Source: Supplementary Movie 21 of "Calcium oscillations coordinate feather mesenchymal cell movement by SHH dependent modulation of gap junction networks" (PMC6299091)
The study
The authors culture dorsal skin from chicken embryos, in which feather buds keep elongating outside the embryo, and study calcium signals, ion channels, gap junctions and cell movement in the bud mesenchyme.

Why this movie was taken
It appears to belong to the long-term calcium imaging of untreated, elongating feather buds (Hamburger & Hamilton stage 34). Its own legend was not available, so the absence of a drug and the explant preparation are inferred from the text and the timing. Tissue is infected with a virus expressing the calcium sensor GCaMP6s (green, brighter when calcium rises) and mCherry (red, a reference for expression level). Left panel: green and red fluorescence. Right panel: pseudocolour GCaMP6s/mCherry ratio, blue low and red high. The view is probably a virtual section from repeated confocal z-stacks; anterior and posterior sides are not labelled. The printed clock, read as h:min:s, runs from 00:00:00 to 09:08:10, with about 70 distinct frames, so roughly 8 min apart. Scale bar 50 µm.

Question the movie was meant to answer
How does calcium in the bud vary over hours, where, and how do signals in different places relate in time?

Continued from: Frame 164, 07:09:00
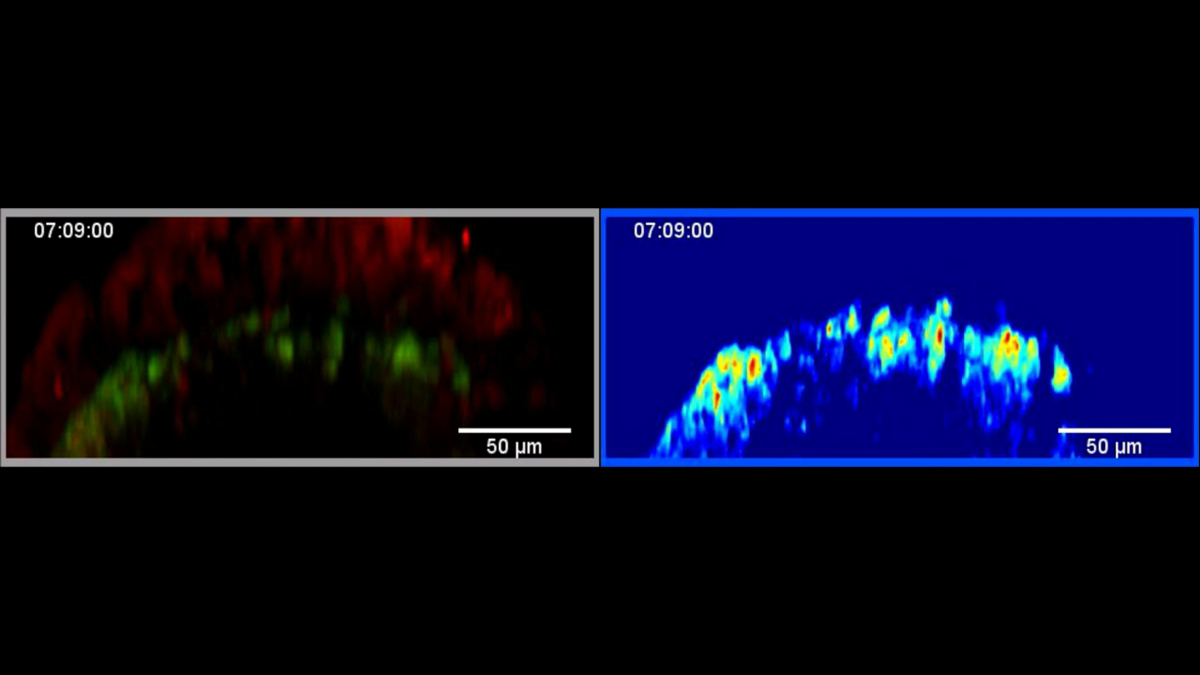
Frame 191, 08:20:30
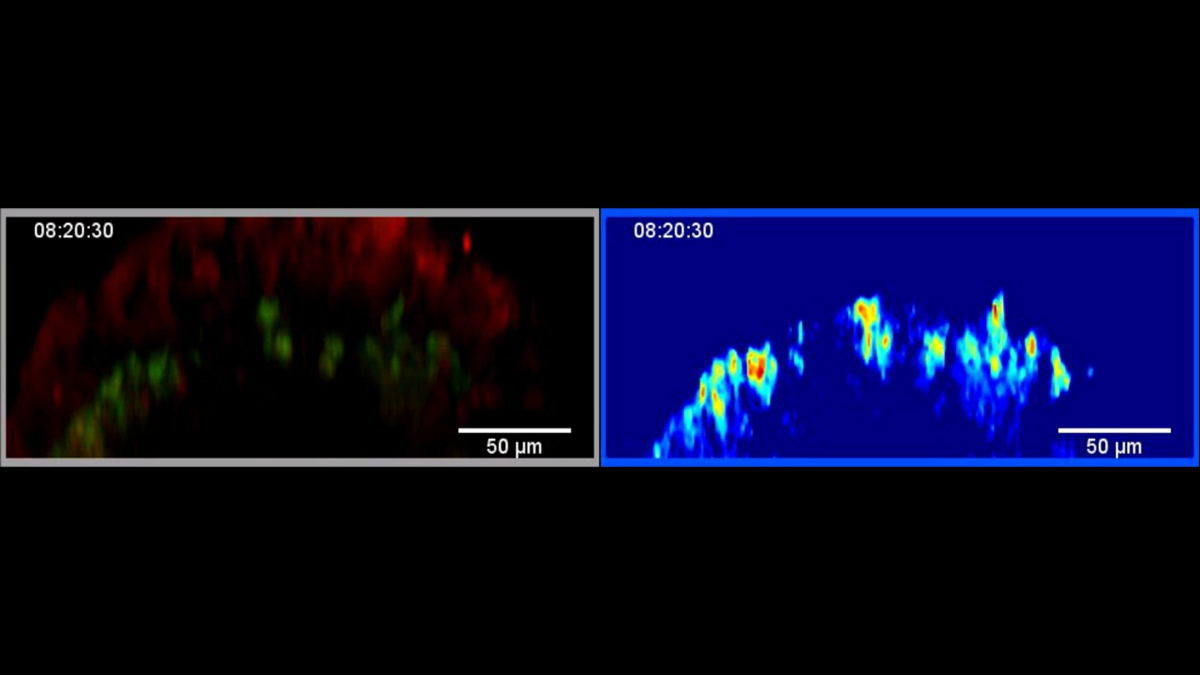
The mesenchymal group is now working as separate clusters rather than one band, and one of them switches back on. On the apex's side nearer the formerly weaker flank, the spot that had gone dark raises its GCaMP6s about fourfold in a single interval, between 461 and 469 min, while mCherry there hardly changes. It then stays high to 500 min. This is the clearest calcium rise of the interval: a local lapse of under an hour followed by abrupt return, though I cannot tell whether the same cells returned.

The nearest active cluster, some 15 µm deeper, was high before, during and after this switch. Another cluster about 30 µm away varies little in GCaMP6s until a modest decline by 493 min; the swings in its ratio largely follow its mCherry. One site can therefore turn on without moving its neighbours, which favours local influx or release over a signal passed along the band. No front links the clusters.

Both flanks thin by 500 min, and the bridging cells toward the formerly weaker flank are almost silent. Where GCaMP6s has halved, mCherry has mostly fallen by half as well, and the isolated low-flank spot loses most of both between 493 and 500 min, so much of this thinning is disappearance of reporter or cells, not proven calcium decline. The outer layer keeps its mCherry.

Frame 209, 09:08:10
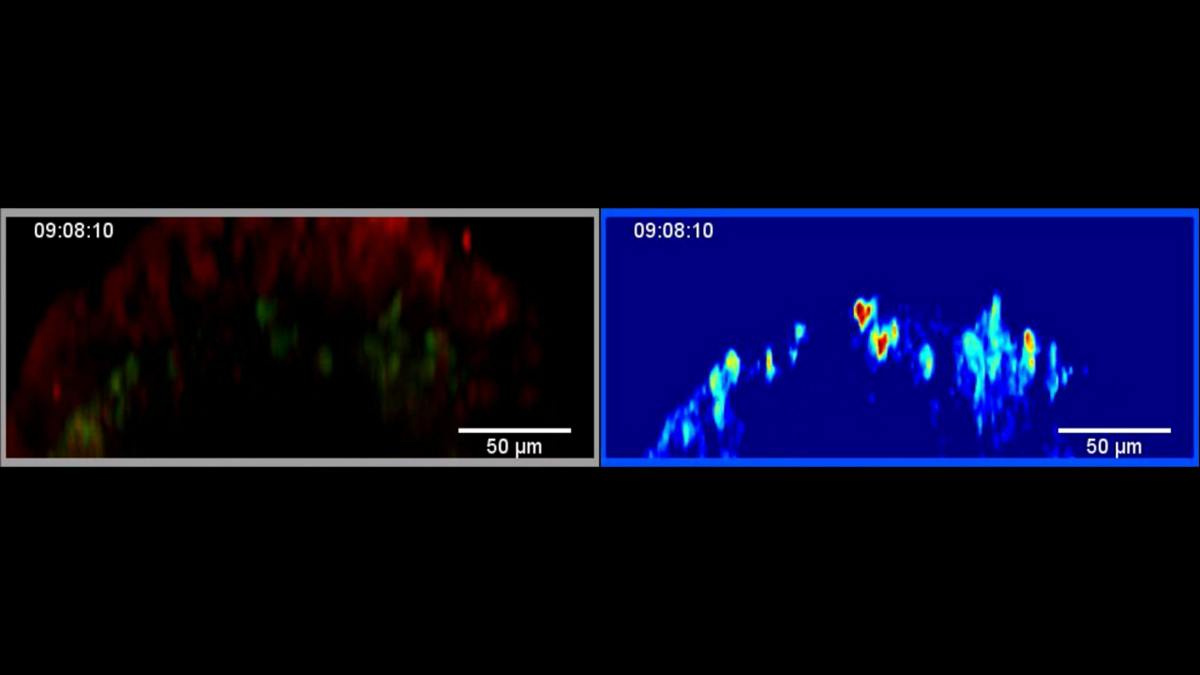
The remaining mesenchymal clusters are disappearing one after another, and the ratio map makes this look like calcium peaks and crashes. On the formerly weaker flank, two clusters about 25 µm apart reach their highest ratio at 516 min because mCherry collapses before GCaMP6s, which is itself already falling. In one, both reporters are nearly gone by 524 min; the other keeps about half its mCherry, and its GCaMP6s falls by 532 min to about a third of its 508 min level. A calcium drop may contribute there, but a shared shutdown is not shown.

Beneath the apex, two compact spots hold strong GCaMP6s to about 532 min. By 548 min both reporters are fading, mCherry faster, so their very high final ratio does not report a rise. A third cluster nearby loses both reporters by 532 min. The opposite flank, by contrast, keeps moderate GCaMP6s and steady mCherry. Outer-layer mCherry also holds, so neither general bleaching nor a gross shift explains the losses; cells moving out of the section, cell death, or failing detection at depth could.

Over nine hours, a quiet mesenchyme thus switched on together, dipped, recovered and recruited more cells, then fragmented as both calcium and reporter were lost. The presumed epithelium stayed near the ratio floor. Coupling and any effect on bud movement remain untested here.

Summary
Feather bud mesenchyme switches on as a group, dips and re-engages over hours, while the layer outside it stays silent. The bud begins almost quiet although mCherry marks cells throughout it. GCaMP6s climbs along the future band from about 24 min, forms an arc by 48 min, steps up by 56 min and stays high to about 87 min, with little change in mCherry. The group then wanes, one flank first, to a trough near 135-143 min, and re-engages by 183 min. From 183 to about 373 min activity spreads down the formerly weaker flank, first some 30-35 µm in under an hour, by recruiting cells already present. Over the first four hours the whole bud also moves about 24 µm toward its tip, by growth or drift. From about 389 min the band thins and fragments. Some sites lose calcium, and one regains it abruptly at 469 min, but many bright cells lose GCaMP6s and mCherry together, so the late decline is only partly a calcium event. Local influx, release and removal, perhaps aligned by gap junctions, probably set the pattern; this movie tests neither.

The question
The movie answers partly. It shows where calcium varies: in a subsurface mesenchymal arc (01:59:10, 03:58:20), after near silence at 00:00:00. It shows variation over hours, with one clear dip and recovery but no established rhythm. Timing is broadly shared: cells rise and fall within the same tens of minutes, yet flanks and single cells differ, and no travelling front is seen. Two companion movies, evidently other views of the same bud, follow the same time course. Late ratio peaks (07:09:00, 09:08:10) are unreliable, because mCherry vanishes from those cells first. At 8 min per frame, a plateau cannot be told from repeated brief transients, and unlabelled sides prevent any anterior-posterior conclusion. In other work, feather mesenchyme is described as passing from sporadic to synchronised calcium signals as elongation starts, needing connexin-43 gap junctions (PMC8214094).

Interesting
First, the group switches on from near silence. This could be a developmental onset, or recovery or stress after mounting and warming. I am confident of the rise, not its cause. A companion bud filmed for as long shows only scattered active cells, so the rise is not universal, though that bud's age and treatment are unknown to me. Imaging buds of different ages after equal settling times would help.

Second, activity stops sharply at the outer layer. The companion volume view shows isolated bright cells above the active core at the start and near 230 and 390 min, so at least some cells in that zone can report calcium. Epithelium may lack the channels or coupling to mesenchyme; the layer's identity is inferred. Epithelial staining, plus ionomycin at the end, would check this.

Third, long-active cells vanish from both reporters within one or two samples, first beneath the apex at 183-199 min and often after 389 min. They may leave the section, die, perhaps after prolonged high calcium, or become undetectable. Gradual core mCherry loss in the quiet companion bud argues that high calcium is not the only cause. I am confident of the joint loss, not its cause. Following cells in the full volume with a death marker and a lower light dose would separate these.

